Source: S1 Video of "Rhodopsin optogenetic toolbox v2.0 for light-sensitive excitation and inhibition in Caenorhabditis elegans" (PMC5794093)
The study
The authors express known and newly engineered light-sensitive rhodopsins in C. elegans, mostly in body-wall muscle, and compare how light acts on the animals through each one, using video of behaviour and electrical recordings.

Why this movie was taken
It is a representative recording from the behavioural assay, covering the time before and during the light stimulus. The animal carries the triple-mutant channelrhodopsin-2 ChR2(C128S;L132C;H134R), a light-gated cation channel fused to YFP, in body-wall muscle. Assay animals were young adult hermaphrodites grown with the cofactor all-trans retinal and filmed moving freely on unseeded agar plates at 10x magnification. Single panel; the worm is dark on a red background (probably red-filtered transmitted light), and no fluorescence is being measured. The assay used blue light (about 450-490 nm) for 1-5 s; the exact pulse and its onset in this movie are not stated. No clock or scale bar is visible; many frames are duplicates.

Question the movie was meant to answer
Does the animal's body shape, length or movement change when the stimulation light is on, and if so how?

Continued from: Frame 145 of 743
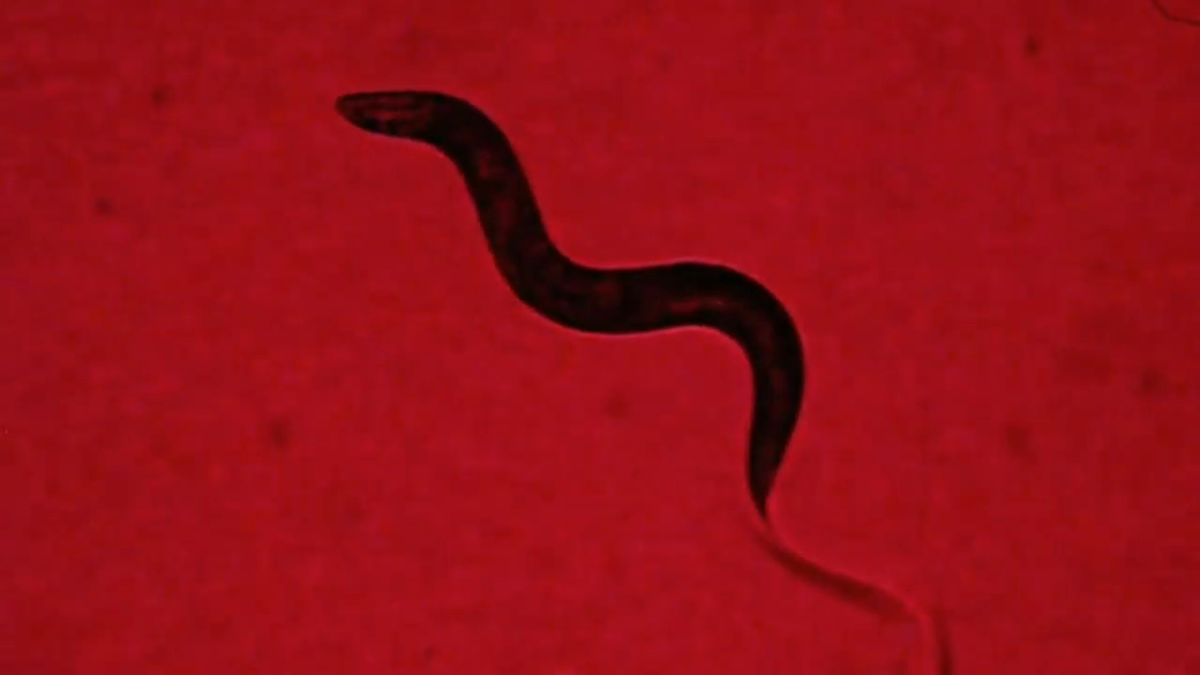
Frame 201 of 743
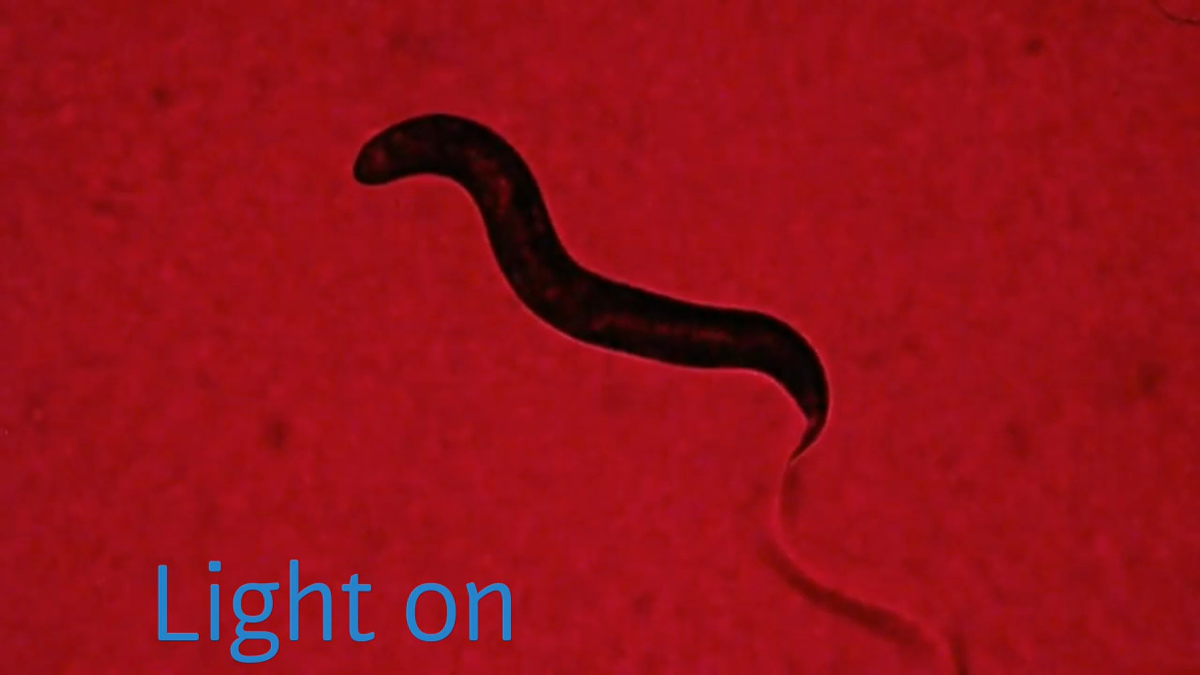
The body-wall muscle has contracted along the whole worm, abruptly and soon after the "Light on" label appears at frame 159. The nose starts turning before the label, so that turn belongs to the ongoing crawl. By frame 163 the body is already about 4% shorter, and by about frame 177 it has lost about 13% of its length, where it then levels off. The trunk thickens by about 5% over the interval, as expected when a worm conserving its volume contracts lengthwise.

At first both ends draw in along the worm's own outline: the nose slides back by about 5% of body length while the tail tip advances by about as much along its groove. Crawling would carry both ends forward, so the retreating nose points to shortening, not locomotion. ChR2 has probably opened and depolarised dorsal and ventral muscle together, letting calcium in and raising tension on both sides. In other work, the related ChR2(C128S) in the same muscle shortens worms by a similar amount, about 12% [PMC3080377].

The bends hold their places while the body shortens. Only afterwards does the segment between the two trunk bends straighten and the posterior begin to leave its track. The remaining bends and the curling head suggest that side-to-side differences in tension persist, so motor-neuron input may still shape the posture.

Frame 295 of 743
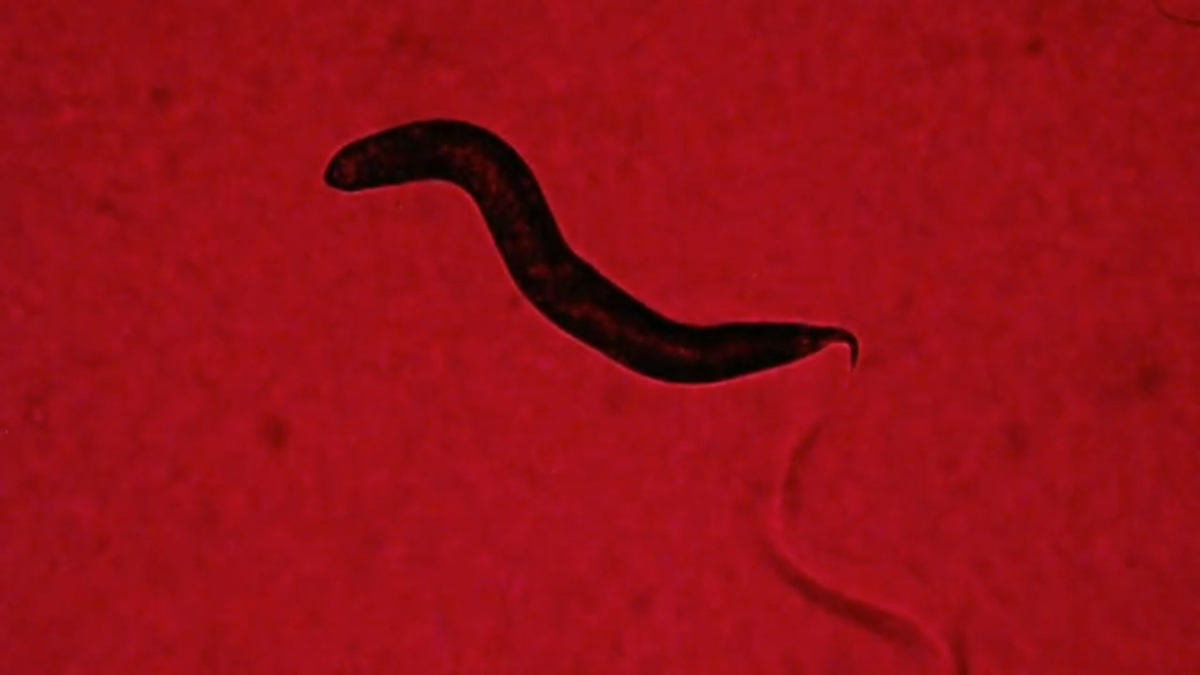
The light-stimulated worm has lost its travelling wave and is now nearly immobile, as expected if ChR2 holds opposing muscle rows contracted together. The change comes early: with the plate still, the rear bend opens and the posterior body swings sideways out of its groove, instead of following it as in crawling. The label disappears by frame 219, as this swing is ending. The hooked nose then extends over the next dozen or so frames, and soon the whole posture freezes. Shallower trunk bends persist, and the thin tail tip, which has little muscle, stays bent.

Sustained calcium entry is probably keeping muscle on both sides tense, so motor-neuron alternation can no longer move the body. Length does not measurably fall below that seen soon after light onset, so the effect here is stiffening and arrest more than further shortening.

If the vanished label means the light went off, the muscle stays contracted without it. Slow closing of the C128S channel could explain that: in other work, muscle contraction through ChR2(C128S) outlasted a 1 s pulse by more than five minutes [PMC3080377]. The movie does not report the light itself, so continued illumination remains possible. Stillness alone could be a pause, though the lasting shortening and abrupt departure from the track make that less likely.

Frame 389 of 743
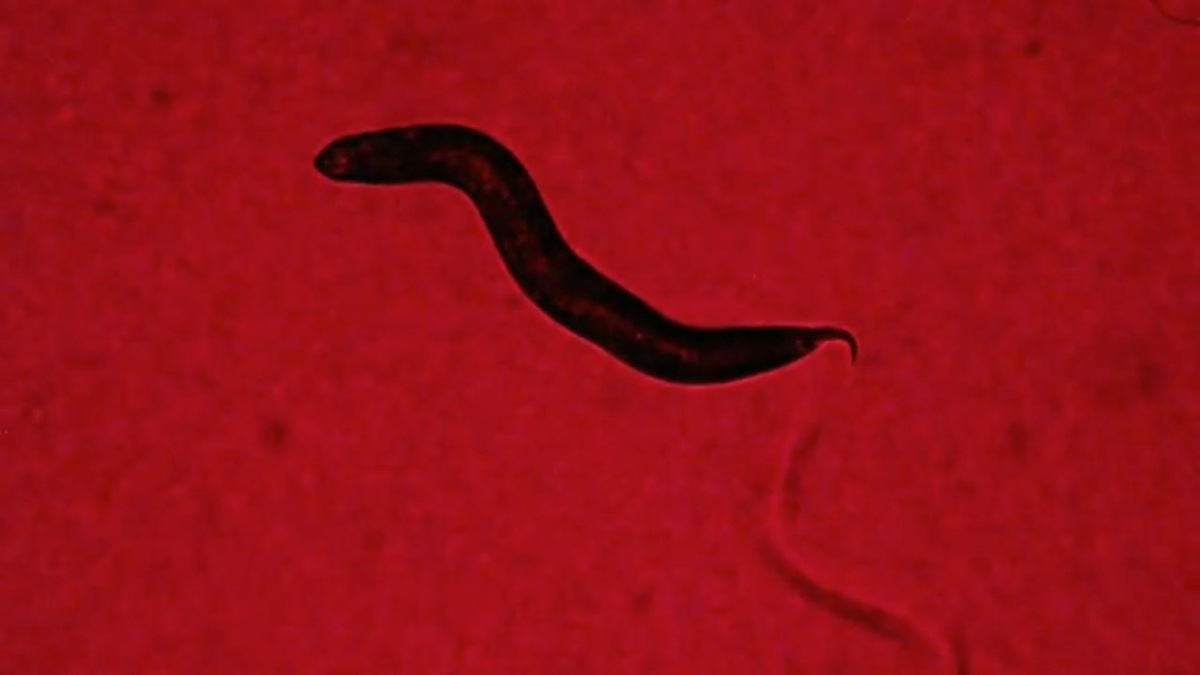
The worm's body-wall muscle remains locked in a nearly static posture, and only the head slowly gives way. With the plate still, the trunk bends and hooked tail stay in place beside the old groove and no wave passes backward, so the animal gains no forward thrust. The head gradually straightens out of its anterior bend and the nose reaches forward by only about 2% of body length, mostly early in this interval. The nose also looks slightly more tapered.

This drift is much slower than the earlier head swings and does not reverse. It could be a first, partial relaxation of head muscle, or a small shift in balance between opposing rows that are still tense. The trunk also slims slightly, losing about 2% of its girth, but whole-body length does not rise. Relaxation should lengthen the animal as it thins, so this is not recovery. A flatter cross-section or a small loss of body contents could contribute, but neither is visible.

The long arrest makes an ordinary pause less likely. It fits sustained ChR2 depolarisation, either from continuing light or, if light ended with the label, from slow C128S closing.

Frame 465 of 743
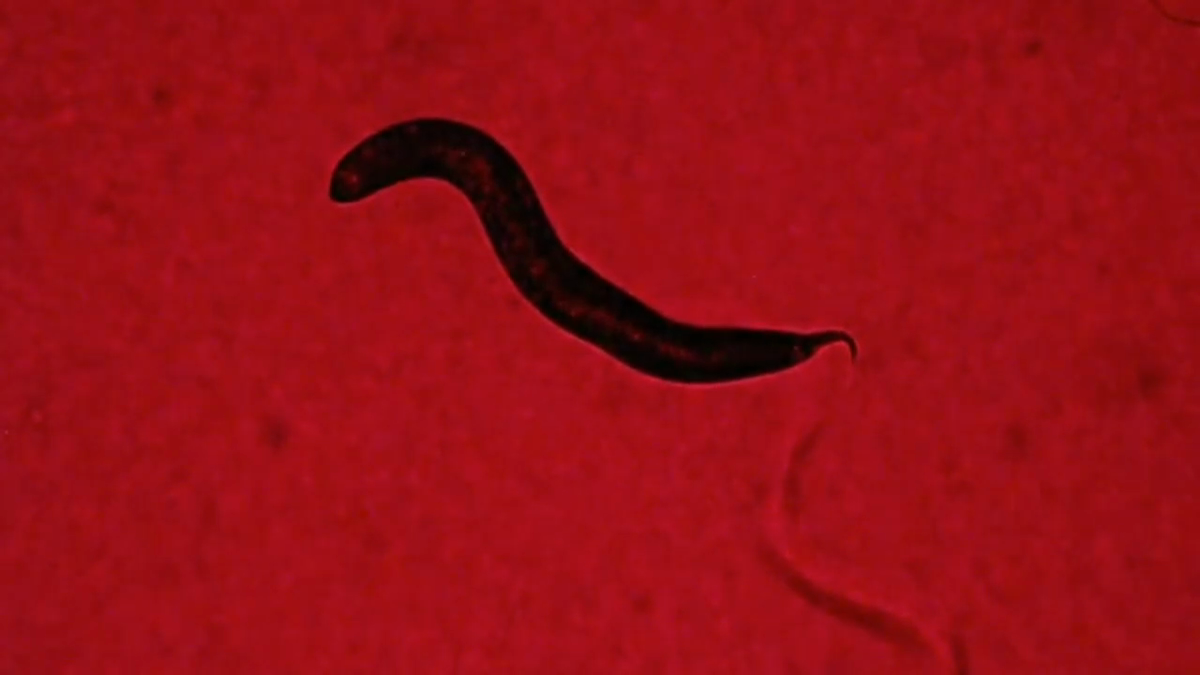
The worm's head now bends again while the rest of its body-wall muscle stays arrested. The head first holds still, then turns steadily back into the anterior bend and deepens the curve at the neck. The trunk bends, hooked tail and old groove stay in register, so no wave travels backward and the animal gains no ground.

Muscle on the inner side of the head must now be pulling more strongly than muscle on the outer side. Head motor neurons may be regaining some control as ChR2 depolarisation weakens, or tension may be shifting between rows that are still contracted. Head movement alone cannot separate these.

This turn reverses the straightening in the last note, so that drift was not simply the start of steady relaxation. The nose draws back mainly because the head curves, and traced length and mid-body girth do not clearly change. Coordinated locomotion has therefore not recovered, still consistent with lasting depolarisation of the trunk muscle.

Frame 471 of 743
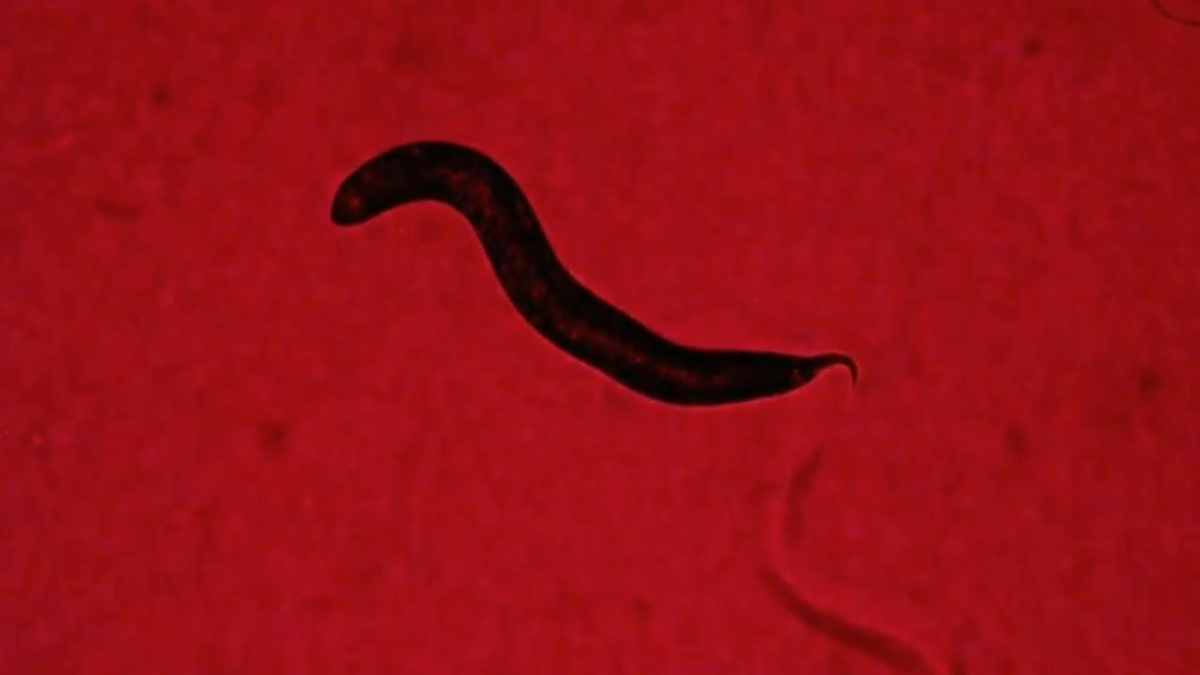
The worm's body-wall muscle stays locked in its arrested posture. The head, trunk bends, hooked tail tip and the old groove behind the animal all shift together by the same amount, so the plate has been moved and the worm has not crawled sideways. Relative to that groove, neither nose nor tail gains ground, and no bend travels along the body.

The head turn from the last note neither deepens nor reverses over this short interval, so there is no sign yet that it is growing into a new locomotor wave. Length and mid-body girth are also unchanged, which means neither relaxation nor further contraction is measurable. The hold is still consistent with lasting ChR2 depolarisation keeping opposing trunk muscles tense, but so brief a stretch adds little evidence and cannot show whether the channels are closing or still being driven by light.

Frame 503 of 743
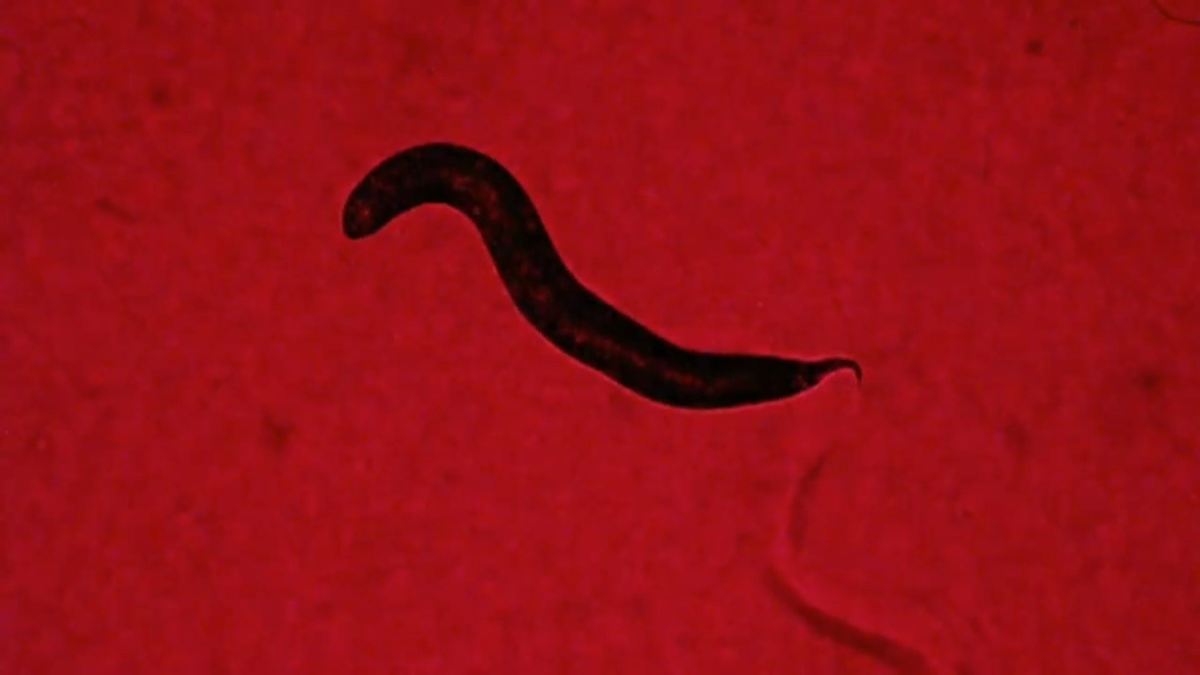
The worm's head deepens its turn again, while the rest of its body-wall muscle keeps holding the arrested posture. For most of the interval the head barely moves. Only near the end does the nose curl further inward, by about 2% of body length beyond the small plate shift shared by the groove and marks in the agar. The trunk bends and hooked tail keep their shape and their place beside the groove, so no wave passes backward and the animal gains no thrust.

This continues the same turn after a pause, so muscle on the inner side of the head is again winning over the outer side. The hold followed by a step suggests fitful head motor-neuron input breaking through, perhaps as ChR2 depolarisation weakens there, but an uneven shift in tension between still-active rows remains possible. Length along the body and mid-body girth do not measurably change, so trunk relaxation is not evident, and lasting ChR2 depolarisation there remains plausible.

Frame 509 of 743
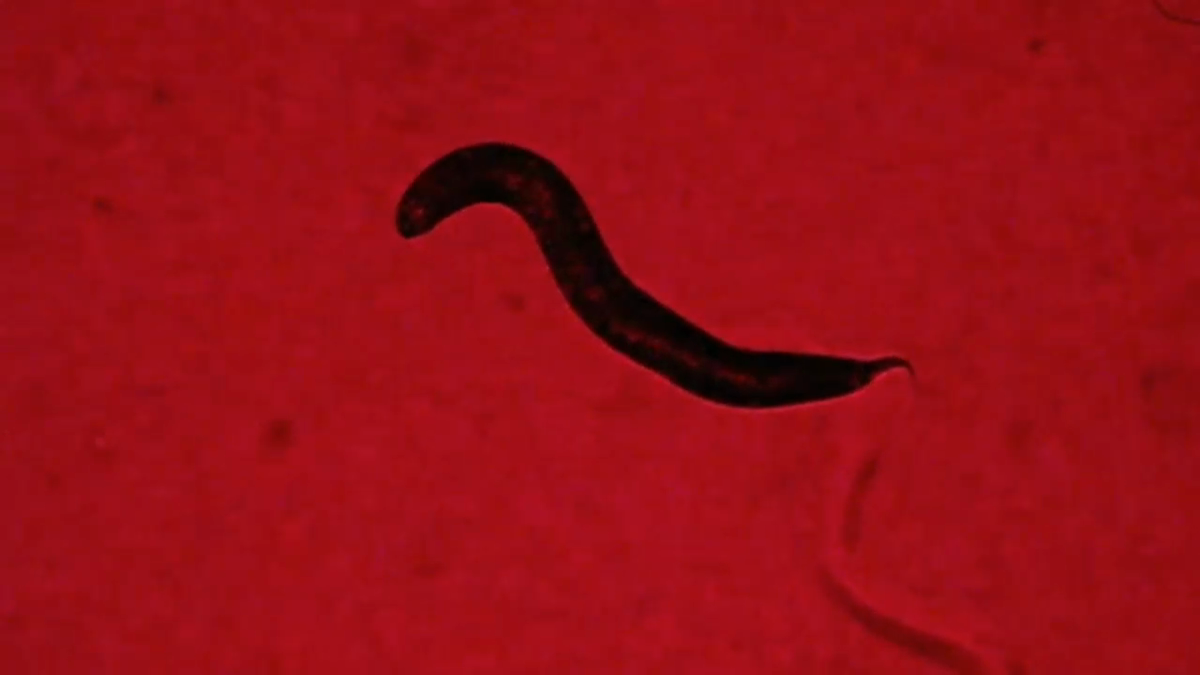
The worm's body-wall muscle stays locked in its arrested posture, and the head turn neither deepens nor releases. The nose, trunk bends, hooked tail and the old groove all shift together toward the tail by about the same amount, so the plate is being moved again and the worm is not reversing. Relative to the groove, neither end makes measurable progress and no bend passes backward along the body.

The step of head curling in the last note therefore pauses here and has not launched a new locomotor wave. Muscle on the inner side of the head is probably holding its extra tension, while opposing trunk rows remain balanced. Length and mid-body girth do not measurably change, so there is no evidence of relaxation. This remains compatible with lasting ChR2 depolarisation, from slow C128S closing or continuing light, but such a short hold cannot separate the two.

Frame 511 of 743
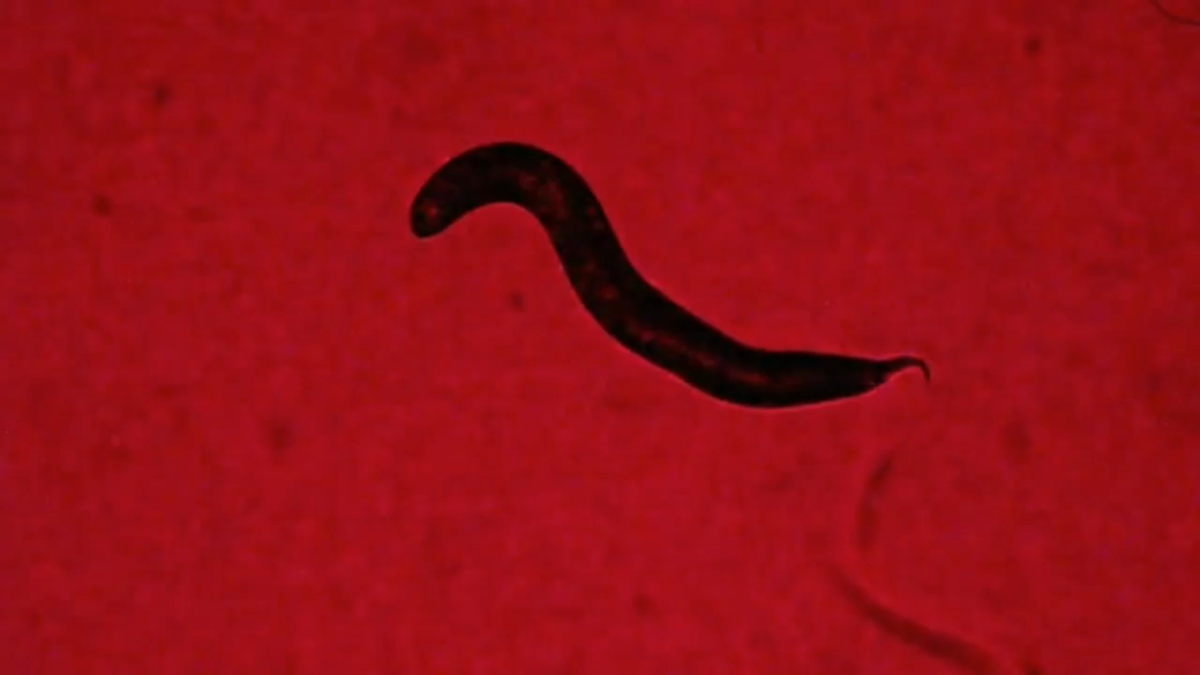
The worm's body-wall muscle stays locked in its arrested posture, with no measurable change over this very short interval. The nose, trunk bends, hooked tail tip and old groove all shift toward the tail by nearly the same amount, so the plate is still being moved and the worm is not reversing. The specks that stay put are probably in the optics, so they are not a reference for crawling.

Relative to the groove, neither end gains ground, and no bend passes along the body. The head keeps its curl, so muscle on its inner side probably still holds the extra tension, without starting a new wave. Length and mid-body girth are unchanged, so neither relaxation nor further contraction is evident. The hold remains compatible with lasting ChR2 depolarisation of opposing trunk muscles, but adds almost no new evidence about whether the channels are closing.

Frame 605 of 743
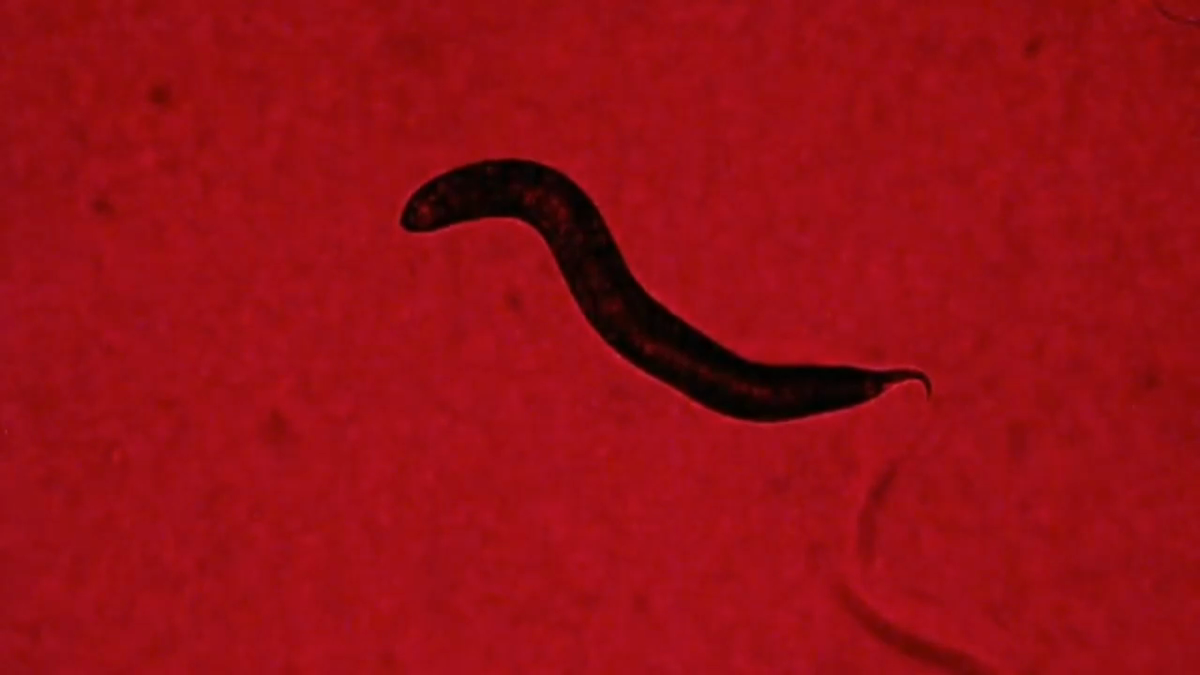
The worm's head releases the curl it had been building, while its trunk body-wall muscle stays arrested. Early in the interval the nose swings smoothly outward by about 4% of body length, after allowing for a small plate shift shared by the trunk and old groove. It then holds almost still for the rest. The neck bend becomes more open, but the trunk bends and hooked tail keep their shape beside the groove, so the swing does not propagate backward and the animal gains no thrust.

Tension on the inner side of the head has probably dropped relative to the outer side. After the earlier straightening and re-curling, this looks like slow, irregular head bending rather than steady recovery. Residual motor-neuron input may be modulating head muscle, although a shift between rows still depolarised by ChR2 would look similar. Body length and mid-body girth do not clearly change, so trunk relaxation is still not evident, consistent with lasting depolarisation there.

